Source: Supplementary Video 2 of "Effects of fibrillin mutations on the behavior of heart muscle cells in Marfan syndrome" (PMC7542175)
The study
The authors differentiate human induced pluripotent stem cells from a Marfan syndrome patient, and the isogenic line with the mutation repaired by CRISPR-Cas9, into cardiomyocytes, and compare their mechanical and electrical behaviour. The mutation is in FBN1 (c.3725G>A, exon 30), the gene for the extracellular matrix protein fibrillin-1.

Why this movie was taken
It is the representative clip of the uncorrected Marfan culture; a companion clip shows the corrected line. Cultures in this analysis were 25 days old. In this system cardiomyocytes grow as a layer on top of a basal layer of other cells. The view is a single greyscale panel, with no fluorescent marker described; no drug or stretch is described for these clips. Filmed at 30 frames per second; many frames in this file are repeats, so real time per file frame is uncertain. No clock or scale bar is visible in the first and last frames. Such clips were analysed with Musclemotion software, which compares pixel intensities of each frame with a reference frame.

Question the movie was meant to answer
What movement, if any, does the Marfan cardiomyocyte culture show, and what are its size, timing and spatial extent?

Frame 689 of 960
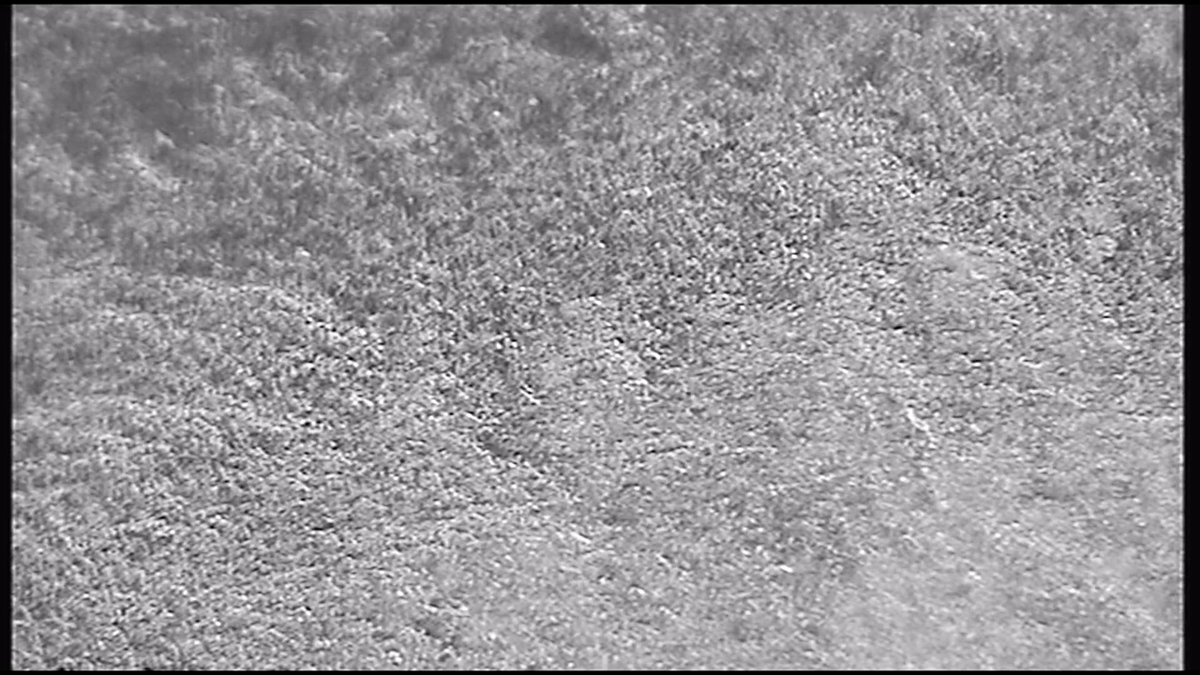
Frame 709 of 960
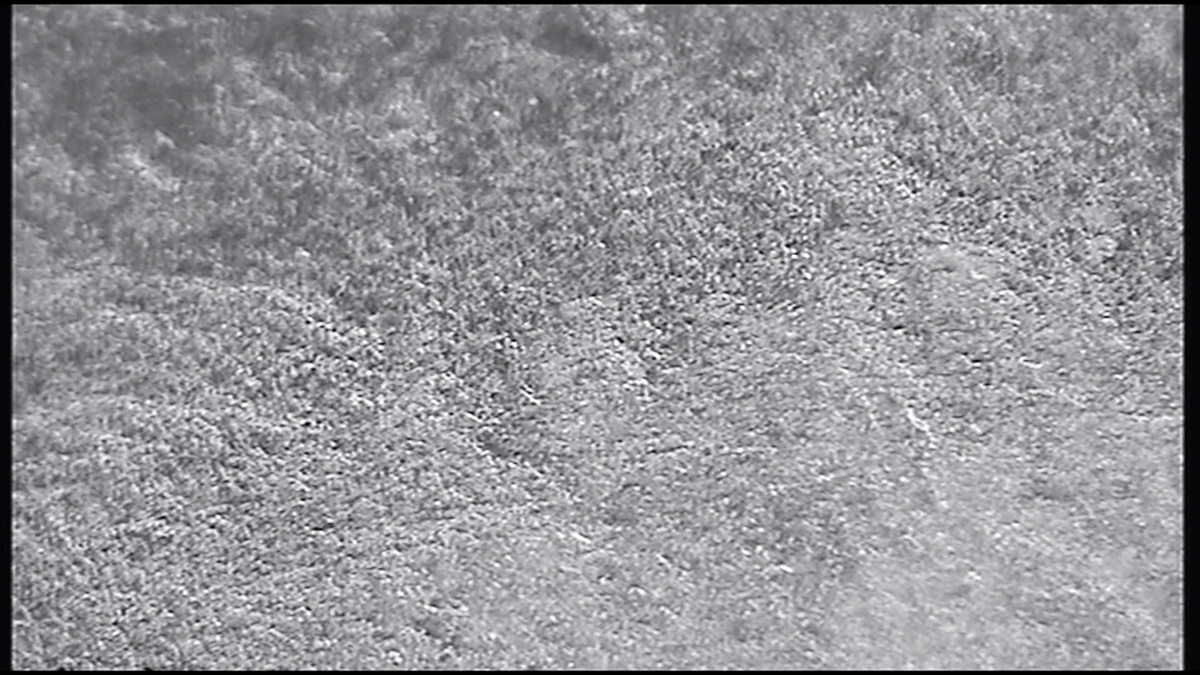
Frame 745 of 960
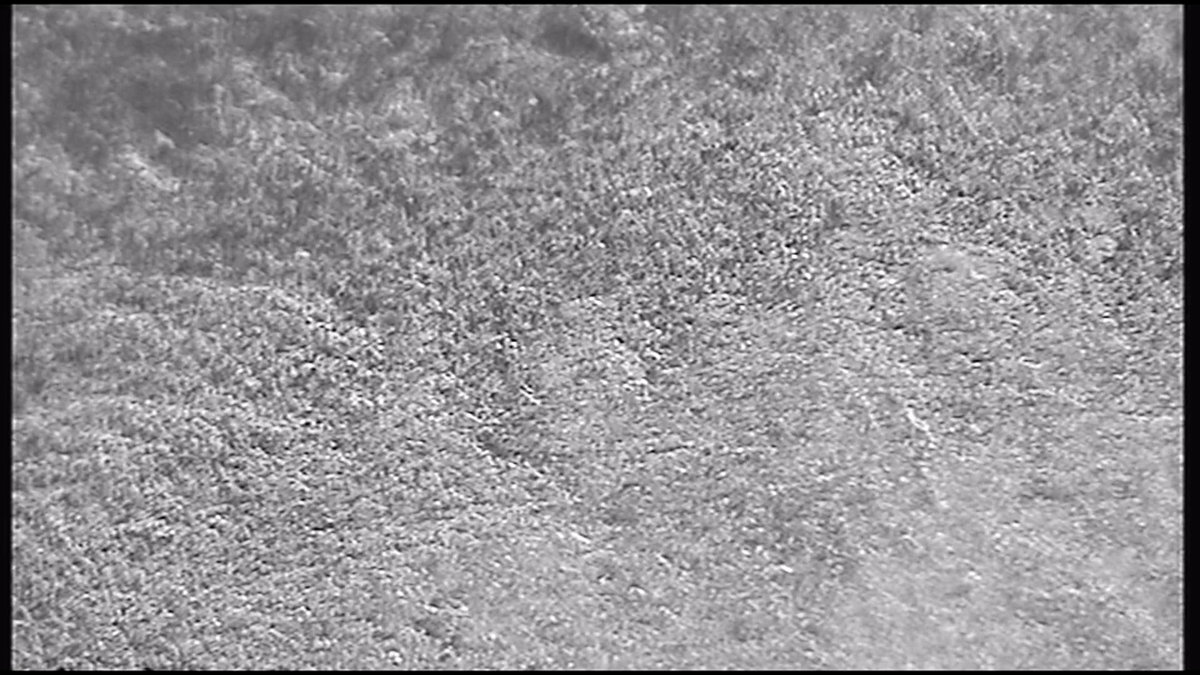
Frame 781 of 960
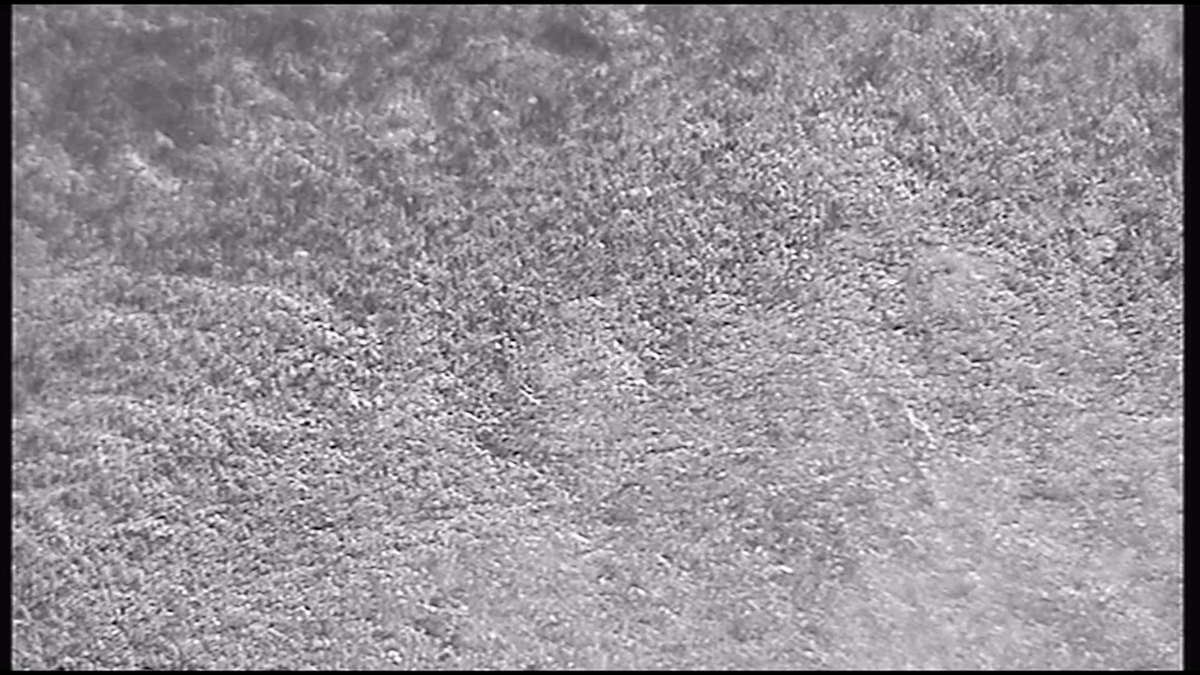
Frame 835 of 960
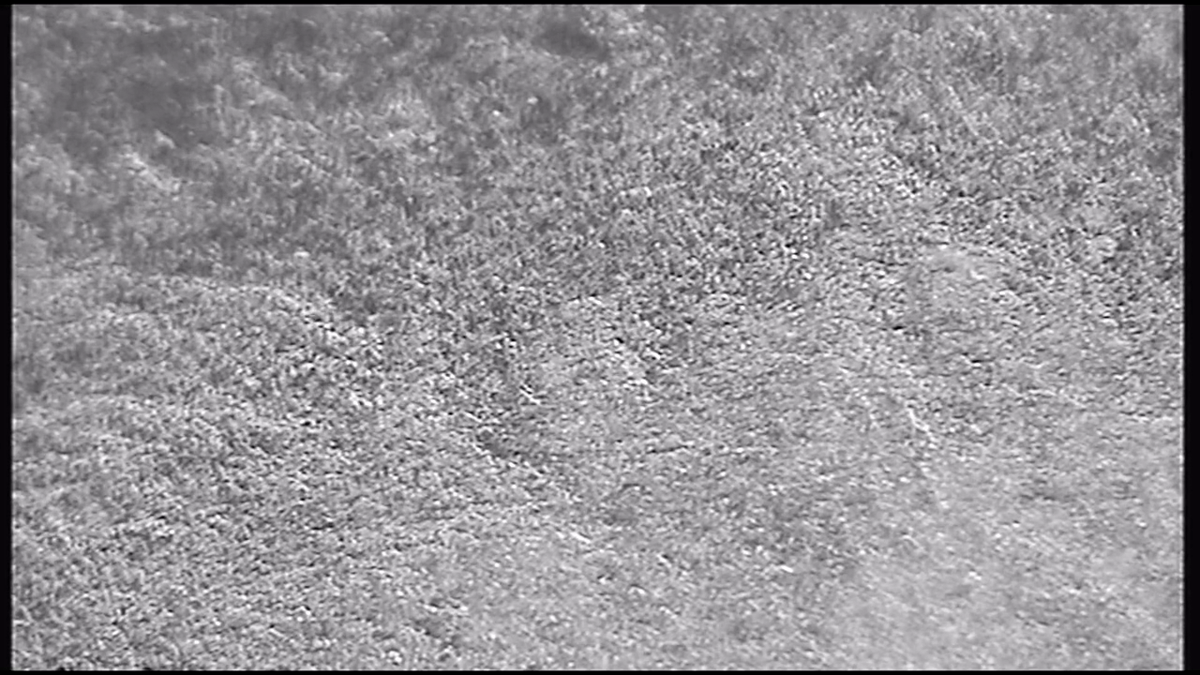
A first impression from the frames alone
The order of contraction across the sheet reverses while the beat rate hardly changes. Through the beat near frame 673 the cells around the smooth patch swing slightly before the far granular end. From the beat near frame 729 the granular end swings and relaxes first, and it does so in every later beat, with a lead of up to about three file frames at the last one. Beats stay 52-56 frames apart. No stimulus is described. Inference: the leading site moved, or the excitation route or the local delay between excitation and force changed. Pacemaker translocation is known in cardiomyocyte cultures, but catching a sustained reversal in a short unlabelled clip is unusual. It also means that any timing or amplitude value averaged over this clip mixes two states. The lag is only one or two sampled steps, so its consistency over five beats is the main evidence.

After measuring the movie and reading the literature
Heartbeat order across a cell sheet reverses
In the one published clip of a Marfan-patient heart-cell sheet, the right side contracts before the left in 11 of the first 13 beats and the left before the right in all of the last 5, and whole-field motion falls over those last beats while each patch shortens almost as much as before.

Untested: no voltage or calcium was recorded with this clip, and there is one clip per genotype, so what follows shows mechanical order in one sheet only.

A sheet of cardiomyocytes usually contracts in an order set by whichever cells fire first. In this unstimulated Marfan culture the order changes. I used local area shortening to separate contracting spots from tissue being pulled. The right leads in 11 of the first 13 beats (two are ties) and the left in 5 of the last 5. The sign changes between frame 669 (right leads by 1.46 file frames, interval 1.07-1.72) and frame 725 (left leads by 1.44, 0.82-1.60), reaching 2.99 at frame 947. Relaxation, a second tracker and a tracking-free signal agree. Sampling alone would give at most about 0.6 frame, and there is no splice or focus jump. The corrected clip keeps its onset order within 0.2 frame in 14 of 14 beats.

The first reader's account needs two corrections. Beats 1-2 were already near-simultaneous, and the reversal is not one step. At beats 13-14 both outer sides precede the centre, and one lower-right focus stays early until beat 16; only at beat 17 are 4 of 4 left foci early and 5 of 5 right foci late. Two meeting fronts fit this well. An early pull toward the lower right fades from about 0.8 to 0.14 px, suggesting the earlier leader lay outside the field. Against this, beat 1 is tied but has a normal pull.

Whole-field score falls too: 5 of 5 late beats lie below 13 of 13 early ones (mean 12.05 to 9.15 at beats 15-17), while local shortening changes 2-3%. That order causes the fall is inference from a single switch: beat 1, a tie, shows no fall, and strain itself correlates with lag (r=0.53). It does not explain the paper's Marfan-corrected difference, as the corrected clip scores about twice as high.

A shift of the leading pacemaker site is about 75% likely. Altered excitation-contraction delay or a new conduction route remain possible, since the two orders can differ in such sheets (PMC7511828).

The paper's Figure 4 plots whole-field amplitude only; I found no activation order in the text or the figures opened. The behaviour is known: the pacemaker moved at least twice in 21 of 30 stem-cell cardiomyocyte recordings, with a two-origin beat (PMC8920264). This is a clear label-free new case of it, chiefly a caution against averaging amplitude over a clip. Nothing ties it to fibrillin-1.

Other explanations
1. Same electrical order, changed regional excitation-contraction delay: about 15%. For: PMC7511828 shows mechanical and electrical order can differ; no electrical record here. Against: 4 of 4 left foci earlier and 5 of 5 right foci later within one interval, with local shortening changed by only 2-3%, and an off-field tug that fades.
2. Same pacemaker, changed conduction route (block or detour): about 8%. For: patchy sheet over non-beating cells; gradual deepening over beats 13-17. Against: both outer sides early at beats 13-14. Not excluded.
3. Passive pulling mistaken for activation: about 1-2% as the full account. For: displacement magnitude is biphasic, and the edge focus (23,41) may be affected. Against: area shortening at interior foci flips too.
4. Repeats, sampling, focus drift or splice: under 1%. Against: checks and the fixed order in the companion clip.
For the amplitude fall, rivals are a small true loss of local shortening (2-3% seen, correlated with lag), or loss of pull from tissue outside the field; neither is excluded.

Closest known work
Nearest: PMC8920264 (opened). Pacemaker translocations in 2D stem-cell cardiomyocytes: at least two moves in 21 of 30 MEA recordings, with an example beat having two origins before settling in the opposite corner. Same: spontaneous reversal between opposite sides with an intermediate state. Differs: electrical, not motion; not Marfan; no contraction amplitude in the passages read. Left as new: a label-free example in 1 clip, and the accompanying fall in whole-field motion with local shortening nearly kept.
PMC9135279 (opened): software that detects translocations.
PMC9541716 (opened): origin switches frequently in murine cultures on MEAs.
PMC4452796 (opened): 1.3-2.8 activation sites per rat monolayer.
PMC7511828 (opened): pacing site sets motion direction and order and changes whole-field maximum contraction speed in hiPSC sheets; electrical and mechanical order can differ. Differs: paced; speed, not amplitude.
PMC9299844 (opened): Musclemotion profiles on rigid substrates complex through heterogeneous motion.
PMC5805275 (opened): Musclemotion lacks vector orientation.

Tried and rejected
Displacement magnitude as an onset marker: biphasic and pull-dominated, exaggerates leads to 4-5 frames; replaced by area strain. Single-step Lucas-Kanade on the corrected clip saturated near 1.3 px with outlier foci; replaced by warped optical flow, onset only. Proof of two rates from left and right intervals: too coarse (58.3 vs 55.5 frames across the switch). Splice, sampling and focus drift tested and rejected. Odd file frames unavailable, so repeats could not be counted exactly. All 40 calls were used, so no further test was possible for this revision.

